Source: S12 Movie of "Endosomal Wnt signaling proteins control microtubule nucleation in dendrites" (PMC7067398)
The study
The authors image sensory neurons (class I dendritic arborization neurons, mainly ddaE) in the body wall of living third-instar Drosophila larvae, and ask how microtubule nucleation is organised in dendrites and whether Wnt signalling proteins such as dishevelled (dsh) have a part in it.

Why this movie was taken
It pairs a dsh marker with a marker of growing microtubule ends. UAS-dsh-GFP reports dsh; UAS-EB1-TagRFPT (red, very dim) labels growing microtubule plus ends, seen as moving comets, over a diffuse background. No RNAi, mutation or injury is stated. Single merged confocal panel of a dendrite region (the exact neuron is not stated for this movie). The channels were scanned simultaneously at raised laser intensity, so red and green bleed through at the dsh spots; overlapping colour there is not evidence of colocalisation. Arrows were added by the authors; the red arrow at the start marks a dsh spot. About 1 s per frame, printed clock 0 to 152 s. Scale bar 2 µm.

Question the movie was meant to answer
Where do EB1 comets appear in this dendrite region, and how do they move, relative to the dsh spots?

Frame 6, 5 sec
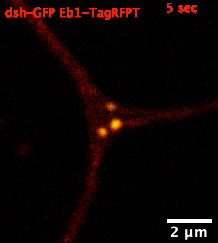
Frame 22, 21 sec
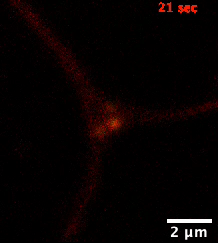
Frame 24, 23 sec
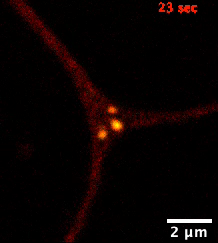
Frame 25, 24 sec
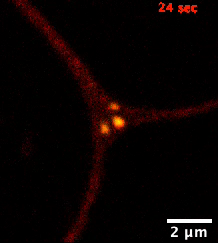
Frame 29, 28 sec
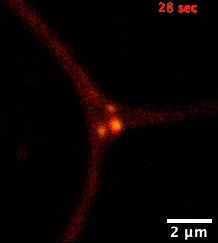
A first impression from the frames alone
Growing plus ends leave one branch point along two branches, so some must grow away from the cell body. Seen: the notes track seven outward EB1 runs at about 0.2 to 0.3 µm/s, three in the branch beside the strongest dsh assembly and four in the branch nearest the deep one. Established: class I dendrites have mostly plus ends growing toward the cell body, and only one branch can lead there. Inference: at least three of the seven grew against the usual polarity, although the sheets do not show the cell body. New microtubules started at the junction may leave in either direction before polarity is sorted. Raised dsh or EB1 expression could also disturb polarity.

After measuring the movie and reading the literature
Microtubules leave one dendrite junction along two branches
At one dendrite junction in a fly sensory neuron, seven growing microtubule tips left along two branches, so at least three probably headed away from the cell body, which lies out of view; this fits the known minority of outward-growing microtubules and is not evidence of a new role for dishevelled.

What could not be tested comes first. The cell body is outside this field, no matched comparison without dsh-GFP exists, and bright spots hide what happens at the junction itself. The movie can show which branches growing ends take, but not their direction relative to the cell body, nor why.

Within that limit the tracks are real. In this one junction, seven of seven claimed outward runs were recovered, three in the right branch and four in the lower, at 0.16 to 0.29 µm/s by the movie's bar. All exceed a frame-shuffled null. One inward hit in the right branch passed the null's 95th percentile but not its maximum, and overlaps an outward streak.

The finding left out an eighth run: a comet growing down the upper branch INTO the junction at 6 to 28 s. The lower run at about 34 s follows it and may be its continuation; about 2 µm is unbridged. Two runs were under way near the start and one first appears away from the spots. At most three of the seven are candidate starts near a spot, so seven exits are not seven starts.

The geometry still implies that at least three of eight runs grew away from the cell body, since one branch normally leads there. If the lower branch is proximal, five of eight go the usual way and the three exceptions enter the dim right branch. If the thick upper branch is proximal, all eight are reversed, against the published baseline.

No special role for dsh is needed. Control trunks have about 10% plus-end-out comets, and only the trunk was scored; another laboratory's class I data give about 11%. In S4 and S5, without a dsh transgene, a single branch carries comets in both directions; three of five movies opened show exits along two or more branches, while S13 does not and S9 is doubtful. In S5 one exit is probably a comet passing through. These counts are by eye. Three of eight is above 10%, but the clip was chosen for a departing comet, and EB1 is a transgene throughout.

The paper's S9B Fig follows one of these seven runs. Branch point starts are reported there and in its successor, and steering of incoming ends is known; two relevant older papers could not be opened. What is left as new is a per-branch count in one clip: a new case of a known kind. Direction-blind starts at dsh endosomes remain an untested idea. Movie and figure disagree on scale, so absolute speeds are uncertain.

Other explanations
(1) Upper branch is proximal (thickest): then 8 of 8 runs grow away from the cell body, a locally plus-end-out process. Against: the trunk baseline. About 12%; needs a wide view. (2) Raised dsh or EB1 mixes polarity. For: UAS drivers used. Against for dsh: both-direction growth in S4 and S5 without dsh transgene. Axin-RFP overexpression left polarity unchanged (S11G), but that is a different protein. UAS-dsh polarity was not found in the passages read; an EB1 effect is untested. About 12%. (3) Focus change or drift: rejected; 7 of 7 runs persist after registration and normalisation and exceed the null. About 2%. (4) Pass-through rather than new starts: possible for the lower 34 s run and not excluded for the two early runs; changes origin, not direction, so it does not compete with the main explanation. (5) A loop or crossing that makes both exits lead to the cell body: untestable in this field, about 3%. (6) Direction-blind starts at dsh endosomes: about 10%, overlapping the main explanation; mechanism untested.

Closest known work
Nearest opened: PMC7067398 (source): same movie; starts at dsh/Rab5 puncta, branch point spawning and about 10% plus-end-out trunk; differs in not counting exits by branch. PMC11703082 (opened): most new trunk plus ends in ddaE start at branch points; polarity trunk-only, in passages read not split by exit branch. PMC7394546 (opened): class I proximal dendrites 88.9% retrograde in controls, so about 11% anterograde; soma and proximal dendrite, before any branch. PMC5940173 (opened): kinesin-2/Apc steering keeps ends that grow into a branch point from turning away from the cell body; concerns incoming ends. PMC3570434 (opened): mixed to uniform polarity during development; ddaE trunk under 5% plus-end-out, over 30% after Kap3 RNAi. PMC7375809 (abstract only): worm dendritic growth cone MTOC with RAB-11 endosomes makes microtubules of both orientations; different organism and site. PMC4072577 and PMC5093339: probably the most relevant older papers, not in the open collection, so unread. Left as new: only the per-branch count in this clip, 3 right, 4 lower, 1 inward upper.

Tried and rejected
Focus flicker, drift and arrow overlays as sources of the tracks. Frame-shuffled null. Joining the upper inward comet to the lower 34 s run by through-junction kymographs and median-subtracted crops: unresolved. Naming the proximal branch from thickness: upper thickest, right dimmest, not decisive. Reading S5 as two-way starts: withdrawn, since one exit follows an arriving comet. Nguyen 2014 and Weiner 2016 not open. S2, with marked cell body, was not opened; the Fig 3B kymographs, stated to be control and Axin RNAi, were viewed instead. The call allowance was used up, so no further test could be added at this revision.

